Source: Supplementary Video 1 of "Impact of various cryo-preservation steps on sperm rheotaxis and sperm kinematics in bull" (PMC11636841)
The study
The authors put bull semen from different stages of cryopreservation into microfluidic channels with a gentle liquid flow and use computer-assisted sperm analysis to measure how the sperm swim and how they respond to the flow (rheotaxis; positive rheotaxis means swimming upstream).

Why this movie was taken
It belongs to the part of the study on frozen-thawed straws from one fertile bull. Semen was extended in egg yolk citrate with glycerol (7% intended final concentration), frozen in liquid nitrogen vapour, thawed at 37 °C and diluted in sodium citrate. Phase contrast on an inverted microscope, 40× objective, camera at 30 frames per second; no stain or fluorescent marker. Single view. The channel for this part is PDMS, 200 µm wide and 20 µm high; flow is driven by hydrostatic pressure at an average of 32 µm/s. Flow direction is not marked, and there is no clock or scale bar in the frames shown. Playback speed is not stated.

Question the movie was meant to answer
How do frozen-thawed sperm move and orient in the channel relative to the liquid flow?

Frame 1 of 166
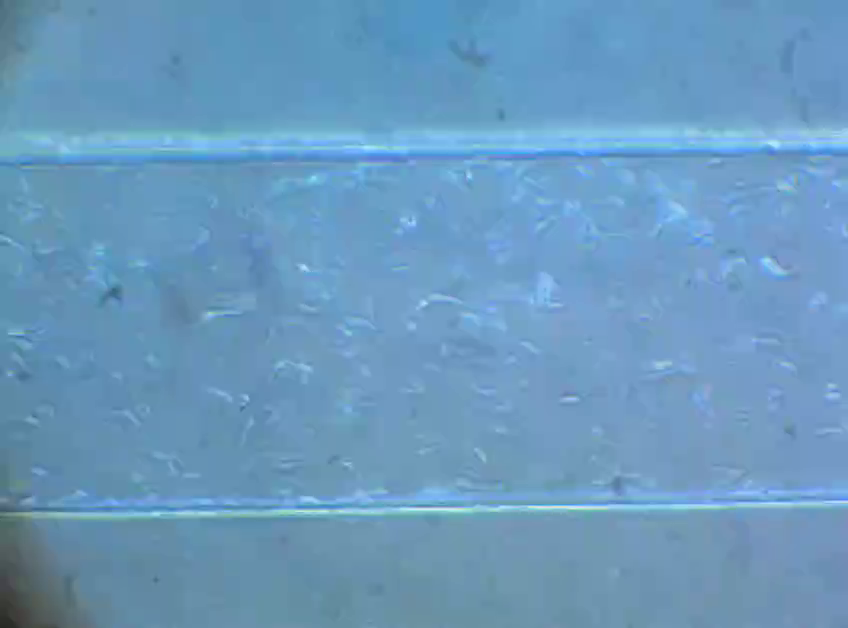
Bull sperm that have been frozen and thawed are spread through a shallow channel in which flow will test their steering. Each cell has a flat head carrying the DNA and a long flagellum, in which ATP-powered dyneins slide microtubules to make the bending wave that pushes it forward. In other work, sperm swimming close to a surface meet fluid that moves faster away from the wall; this shear swings the tail downstream and turns the head upstream. Rheotaxis is therefore thought to be largely mechanical, but it needs a beating tail. At an average of 32 µm/s in a 20 µm gap, shear at floor and ceiling should be roughly 10 per second. Freezing and thawing can injure membranes and mitochondria, so the movie asks how many cells still swim and turn into the flow.

Here the sperm are dense between the side walls, with some along the walls themselves. Many bodies lie roughly along the channel axis, though others are oblique, and sharp and blurred cells suggest several depths. Axial alignment may reflect shear, but drifting dead cells can align too. Some small specks could be egg yolk particles. One still cannot show swimming, viability, flow direction or, for most cells, which way the head points.

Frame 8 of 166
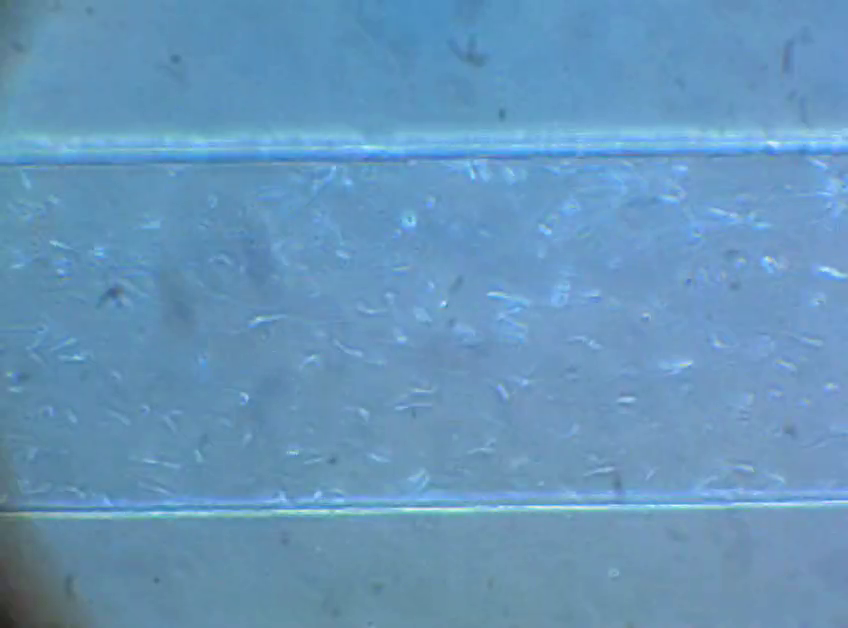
The sperm are now moving, and several travel the same way along the channel, away from the shaded end of the view. At least four, mostly near mid-width, advance roughly 30–35 µm, using the 200 µm channel width as scale. One nearby cell or overlapping pair covers only about 10 µm, while a rounded object nearer one wall and a few others stay put. So the cells do not all move as one body; some are probably stuck or slowed near a surface.

The shared heading fits either active swimming or transport by flow. One traveller changes its curvature, which may be flagellar bending or rolling; another keeps its compact outline and could be a passive passenger. If these are real-time 30 per second frames, they move at about 140–150 µm/s. That is far above the stated 32 µm/s, so either they swim, or the local flow or the playback rate differs from the stated values. Without flow direction or readable heads, this is not yet evidence of upstream turning.

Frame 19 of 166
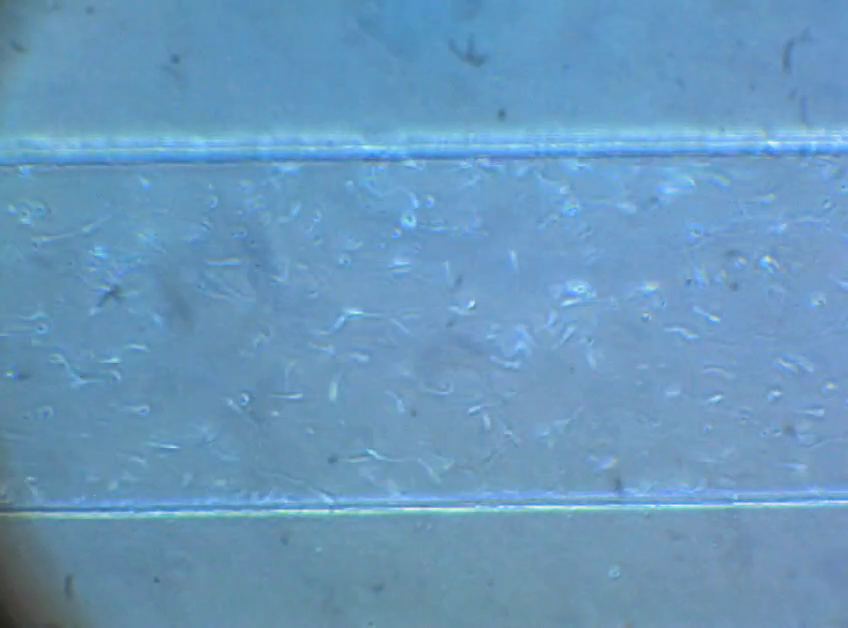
Sperm now move in two opposite directions: cells across mid-channel travel away from the shaded end, while some close to both side walls travel toward it. One wall sperm covers about 30 µm in these eleven frames, and one at the opposite wall about 40 µm in nine. A compact bright speck at mid-width drifts about 16 µm away from the shaded end. If it is a passive particle, flow runs that way and the wall sperm are swimming upstream, which is positive rheotaxis. A dead cell cannot move against the current, so their dyneins must be working. Flow is slowest in the corners where the walls meet floor and ceiling, and in other work bull sperm in microchannels swim mostly along corners (PMC4876399).

At mid-width a long body changes from a shallow arc to an S while it advances about 50 µm, and a compact neighbour covers about as much. Such similar travel suggests transport; the new curve could be beating, tumbling or two overlapping cells. A hook-shaped cell moves little, and several rounded objects stay put.

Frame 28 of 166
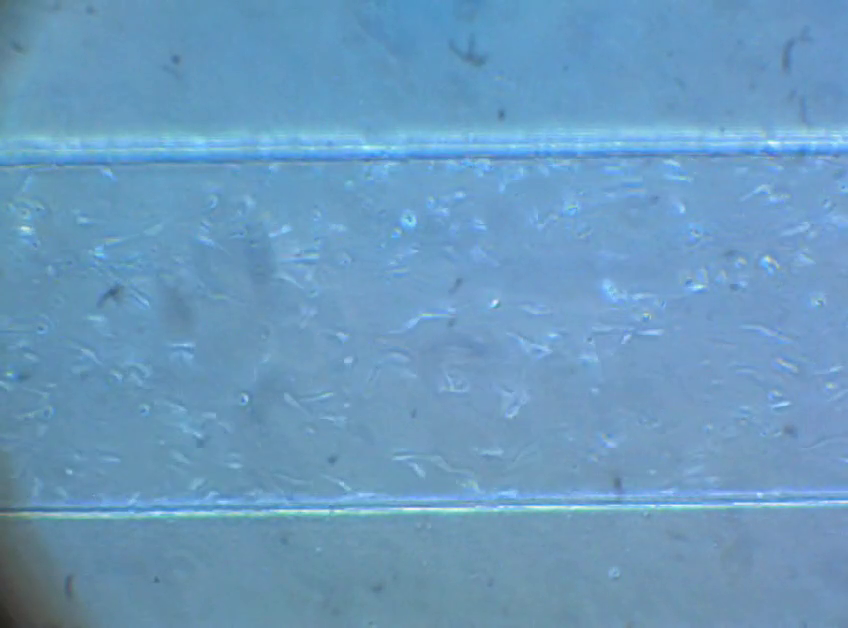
The current carries most sperm away from the shaded end, while some at both side walls hold their course against it. At least two near each wall advance toward the shaded end, by about 25–40 µm in nine frames. The bright speck stays compact and drifts steadily by about 13–14 µm the other way. If playback is real-time, that is near 45 µm/s, close to the 48 µm/s expected at mid-depth when a shallow channel averages 32 µm/s, although a passive tracer could sit at another depth in a faster flow.

The S-shaped body at mid-width covers about 45 µm downstream, roughly three times as far, but keeps nearly the same S throughout. A beating flagellum should have changed that curve, so faster fluid explains its pace better than thrust. It could be one stiff sperm or two joined end to end. The hook-shaped cell also keeps its form, with a small bright spot inside the bend, and drifts about 10 µm; a passing cell overlaps it at the end. Several rounded objects still do not move, probably because they adhere.

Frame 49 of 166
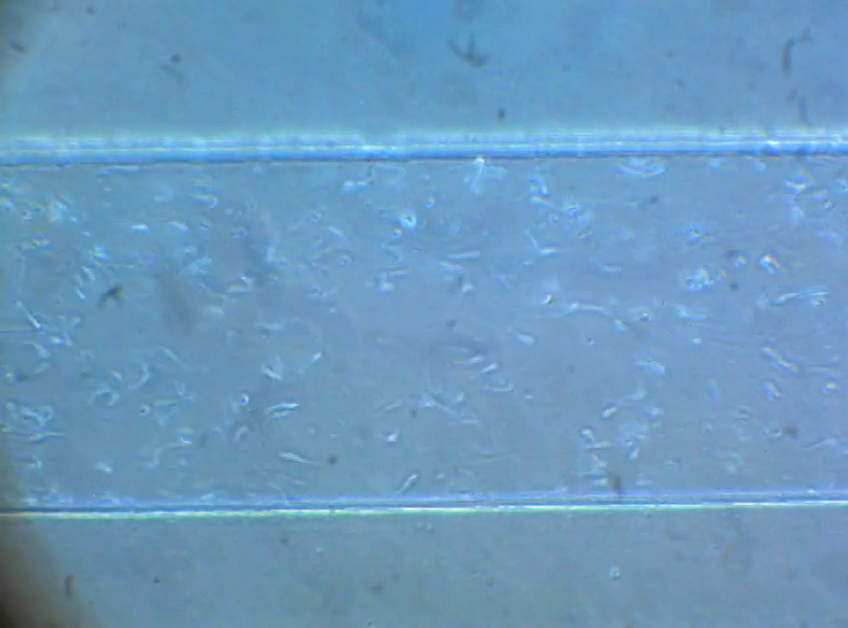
Near the walls some sperm out-swim the current, while in mid-channel the current carries cells whichever way they face. One sperm along each side wall travels about 70 µm toward the shaded end in these 21 frames, far more than any flicker or overlap could mimic. Sustained progress against the drift needs a working flagellum, so freezing and thawing have not abolished rheotaxis in these cells.

In mid-channel one sperm keeps its thick, bright end, probably the head, toward the shaded end, yet is carried tail-first about 85 µm with hardly any bending. The S-shaped body advances about 90 µm and overtakes the bright speck, which covers only about 32 µm. It holds its S for the first ten frames, then its leading part slowly folds down, which fits tumbling or a stiff pair better than a regular beat.

The hook-shaped cell keeps its form and drifts about 26 µm, so it is probably an immotile sperm in slow fluid. A bent tail like this can follow cold or osmotic shock, though the movie cannot show the cause. Several rounded objects stay stuck.

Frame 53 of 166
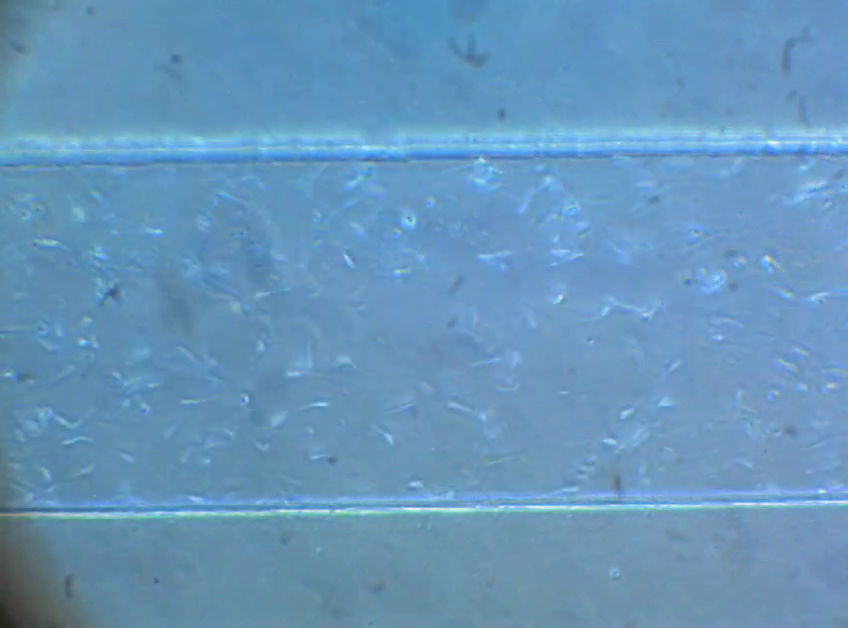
Both movements continue over this short interval. Along the side walls, sperm already heading toward the shaded end advance another 10–20 µm, so their upstream swimming is steady. In mid-channel the S-shaped body travels about 20 µm downstream while the bright speck behind it drifts about 6–7 µm. Its leading part stays folded, with no rhythmic change that would show a beat, and its front reaches a stationary rounded object, where crossing and contact look alike.

The bright clump moves about 9 µm at its earlier steady pace. A compact sperm nearer the opposite wall covers about 10 µm with little change in outline, so it may be a passenger. In pressure-driven flow, fluid moves faster at mid-depth than near the floor or ceiling, so such different speeds need no difference in swimming.

Several rounded objects still hold their places, probably attached. The interval is too short to judge turning.

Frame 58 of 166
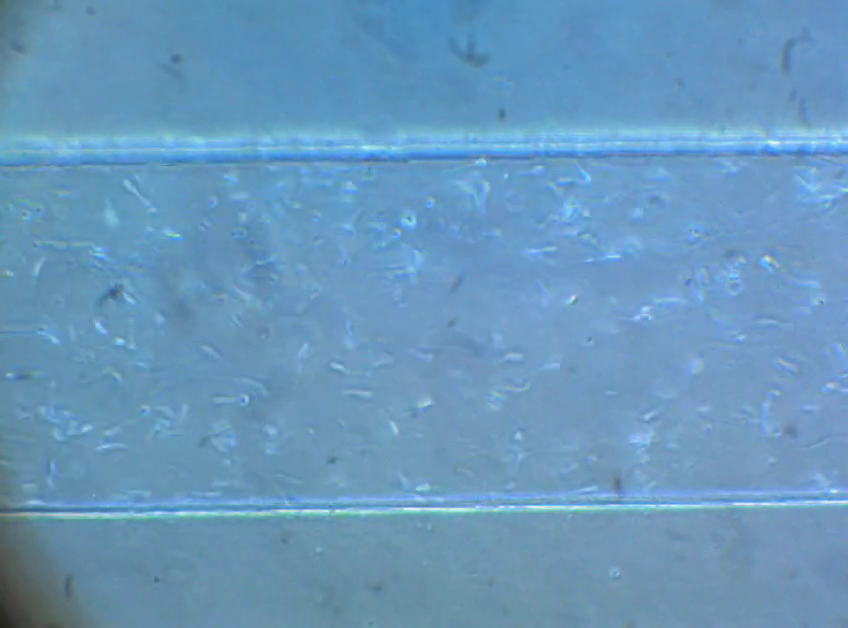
The current keeps carrying mid-channel sperm away from the shaded end, and body direction does not always set the path. One compact sperm near the shaded end stays oblique while it drifts roughly 15 µm mostly along the channel, as expected when flow, more than thrust along its own axis, moves a cell. The bright speck covers only about 7 µm. If both are passive, the sperm probably lies nearer mid-depth. At real-time playback, though, it would move at 80–90 µm/s, above the 48 µm/s expected at mid-depth, so either it also swims or the playback or local flow differs from the stated values.

The sperm along both side walls go on the other way, each gaining about 20 µm toward the shaded end. They probably succeed there because fluid in the corners is slow enough for their thrust to win.

Another sperm closes by roughly 10–15 µm on a rounded object that stays put. The object is probably attached; contact and overlap at different depths look alike. The clump advances about 10 µm, as before.

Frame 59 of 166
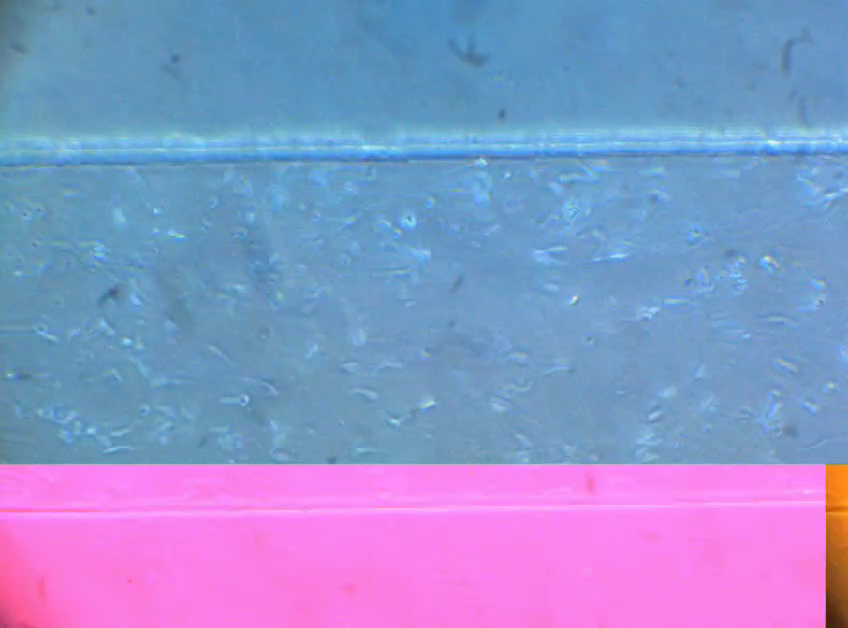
The system continues as before, with the current carrying mid-channel cells away from the shaded end. Over this single step, a spindle-shaped sperm near the shaded end advances about 4 µm and a curved sperm beside a rounded object about 6 µm, while the bright speck shifts no more than about 1 µm. The rounded objects stay in place, so most are probably attached. The two sperm may be adding flagellar thrust or riding faster fluid at mid-depth, and one step is too short and too blurred to separate these. A beat is not resolved, because neither outline changes clearly.

A recording fault replaces the image along one side wall, and the wall's line is still faintly present beneath it, so the channel and sperm have not changed there. The upstream swimmer I was following at that wall cannot be seen in this frame. At the opposite wall faint sperm remain where upstream swimmers should be, but one step is too small to measure their progress.

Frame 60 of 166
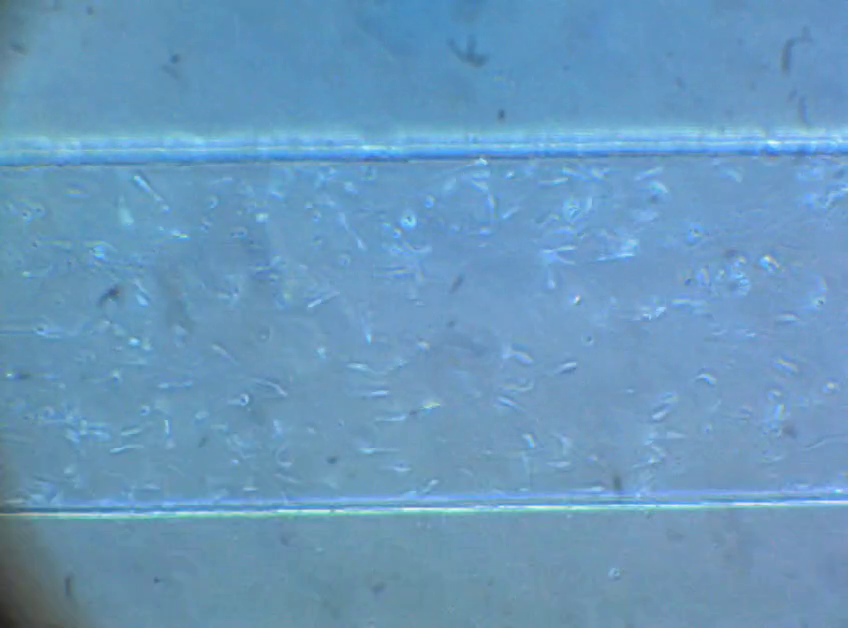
Upstream swimming goes on at the side wall that was hidden: with the view restored, a sperm close against it lies about 7 µm nearer the shaded end than just before the fault. That fits its steady pace, so the lost frame did not interrupt it. Other short bodies lie close to that wall, some along it and some at an angle, where flow is slowest. In other work bull sperm in microchannels swim mostly along corners and walls (PMC4876399), so this is where rheotaxis should show first, though drifting or stuck cells can sit there too.

In mid-channel the curved sperm advances about 5 µm past the rounded object, which holds its place, so their apparent contact was probably overlap at different depths. The spindle-shaped sperm moves only 2–3 µm and the bright speck 1–2 µm. Near the shaded end, one body lies across the channel, so shear has not aligned every cell. Many outlines look sharper because the image has recovered, so I do not read their altered shapes as beating.

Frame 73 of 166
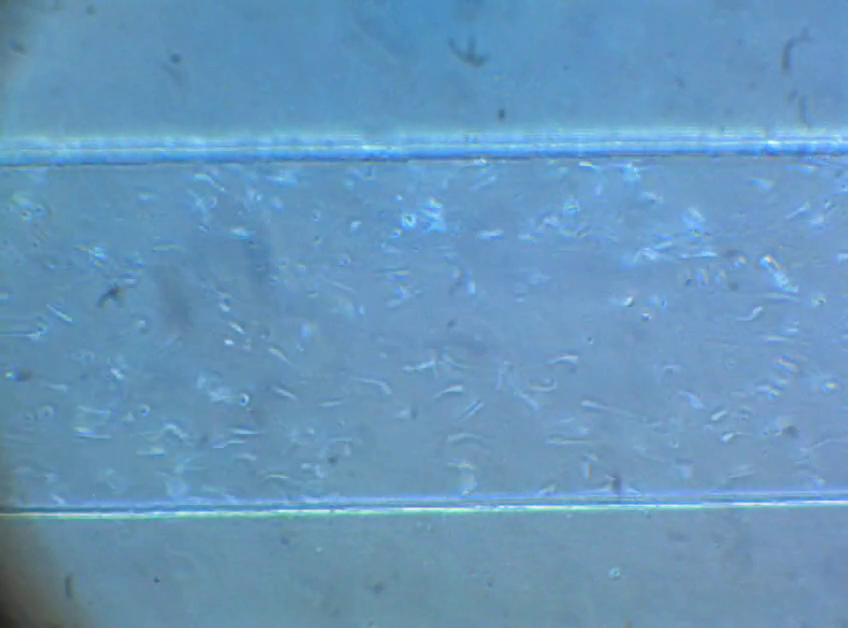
Near the walls sperm are beating and some swim upstream, while in mid-channel transport by the current dominates. One wall sperm advances about 45 µm toward the shaded end, and one at the opposite wall probably more. About 8 µm from one side wall, a sperm swings its bright head from side to side, one full swing about every seven frames, while it slips roughly 25 µm downstream. That rhythm is the clearest sign yet of a working flagellum; it may be beating or rolling.

The curved sperm beside the attached rounded object advances steadily by about 60 µm, keeping a thick, bent leading end and a trailing tail for most of the way. Two sperm lying along the axis initially keep a similar pace, and a compact bright body nearer the shaded end, possibly a particle or a head seen end-on, covers about 50 µm. Such similar speeds across different shapes suggest shared transport at faster depths, though similar swimmers could match too. The bright speck advances only about 30 µm, so it probably lies in slower fluid.

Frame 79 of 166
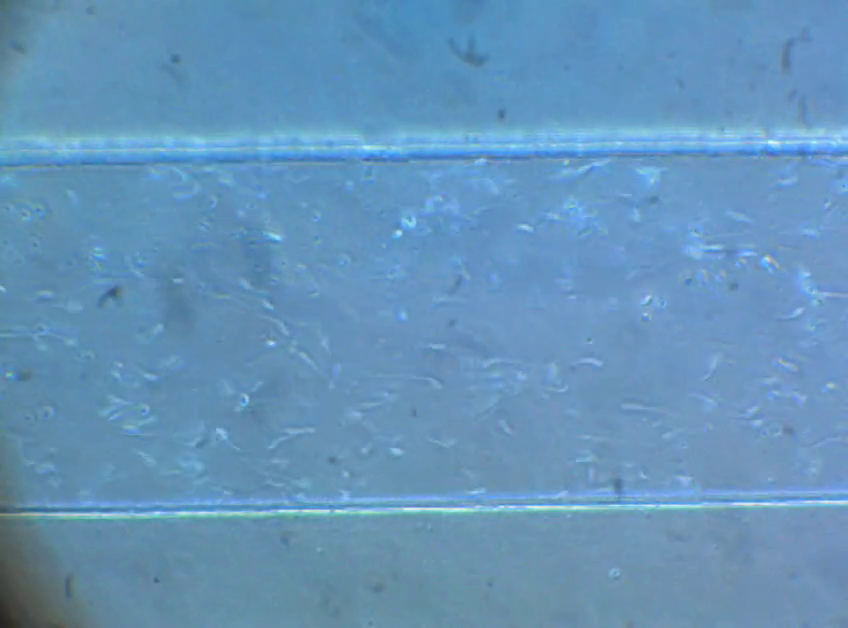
The flow is overpowering at least one sperm that faces into it. A long, straight sperm at mid-width has its thicker, brighter end, probably the head, toward the shaded end and its tail trailing downstream. It is carried tail-first about 22 µm and hardly changes heading. That is the posture rheotaxis predicts, but not upstream progress. Shear may hold a weak or immotile cell this way, or its thrust may be too small. A neighbour that faces downstream covers about 27 µm, so head direction makes little difference to transport here.

Active bending is clearer in another sperm, which passes from an arc through a straighter shape to an S-curve and back to an arc in six frames while it moves only about 12–17 µm. One complete cycle fits flagellar beating or rolling better than rigid drift. The hook-shaped cell beside it keeps its form and moves about 7 µm, so slow travel alone does not show swimming.

Upstream progress is confined to slow fluid: sperm along both side walls gain 20–25 µm toward the shaded end. One slender cell about 65 µm from a side wall probably edges up by 9 µm, perhaps close to floor or ceiling.

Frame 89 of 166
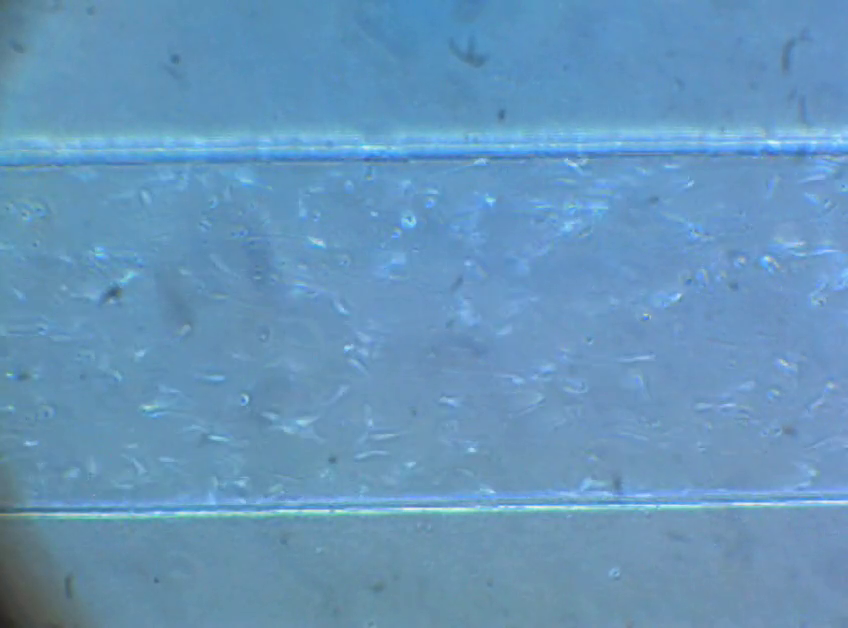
The current is carrying sperm that show no sign of driving themselves, whichever way they face. The downstream-facing sperm at mid-width travels about 48 µm head-first; its tail stays thin and nearly straight, and its head neither swings nor rolls visibly. The long, straight sperm facing the shaded end is carried tail-first about 43 µm, just as stiffly. Nearby, the sperm that bent earlier repeats its arc and straight shapes about every six frames, so a beat can be seen at this frame rate. The two stiff cells are therefore probably not beating. Freeze–thaw injury is one possible reason, but the movie cannot test it. Passive elongated cells in shear tend to spend most of their time along the flow, facing either way.

The hook-shaped cell keeps its form and drifts only about 12 µm, probably in slower fluid near floor or ceiling. Rounded objects remain attached.

Active cells still make headway elsewhere: sperm at both side walls advance about 30–40 µm toward the shaded end, and a slender one about 65 µm from a side wall probably gains 15 µm.

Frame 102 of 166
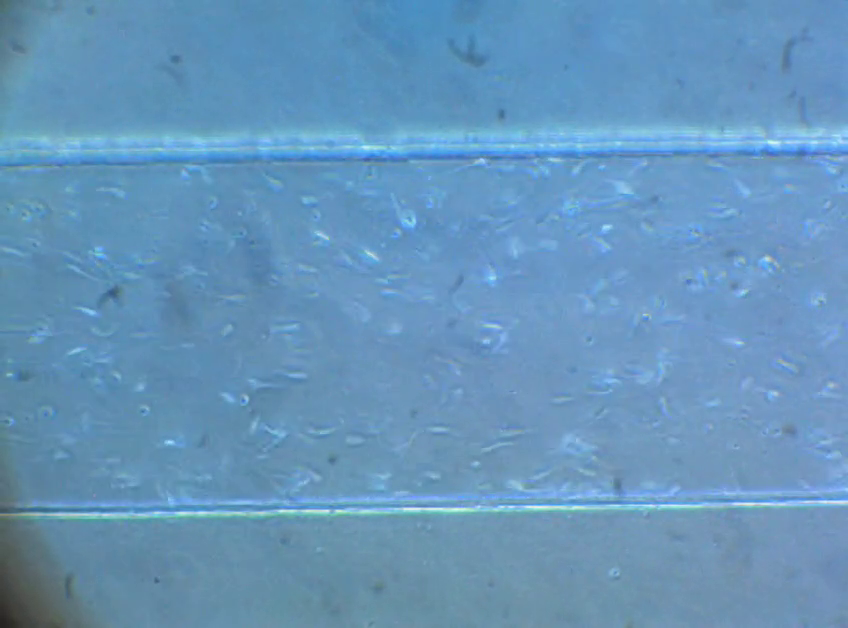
The flow probably turns weak sperm over as well as carrying them. In the half farther from the shaded end, one cell advances about 30 µm in the first six frames while it goes from a slanted, elongated outline to a short, bright spot, then can no longer be followed. That fits passive tumbling in shear, until it is seen nearly end-on, though active rolling or a change of focus could look similar. Such brief flips are expected between long spells along the flow.

Attachment explains other cells. An oblique body holds both position and angle while neighbours pass. If it is a sperm, it is probably stuck at more than one point, since one tethered only by its head should swing its tail downstream. A bright body drifts steadily, about 45 µm, past a row of stationary rounded objects without being caught. The hook-shaped cell keeps its form over roughly 15 µm, again in slower fluid, until others overlap it.

Beside one side wall a wriggling sperm gains about 23 µm toward the shaded end, and the slender cell about 65 µm from a wall probably gains 16 µm, so a minority still swims upstream.

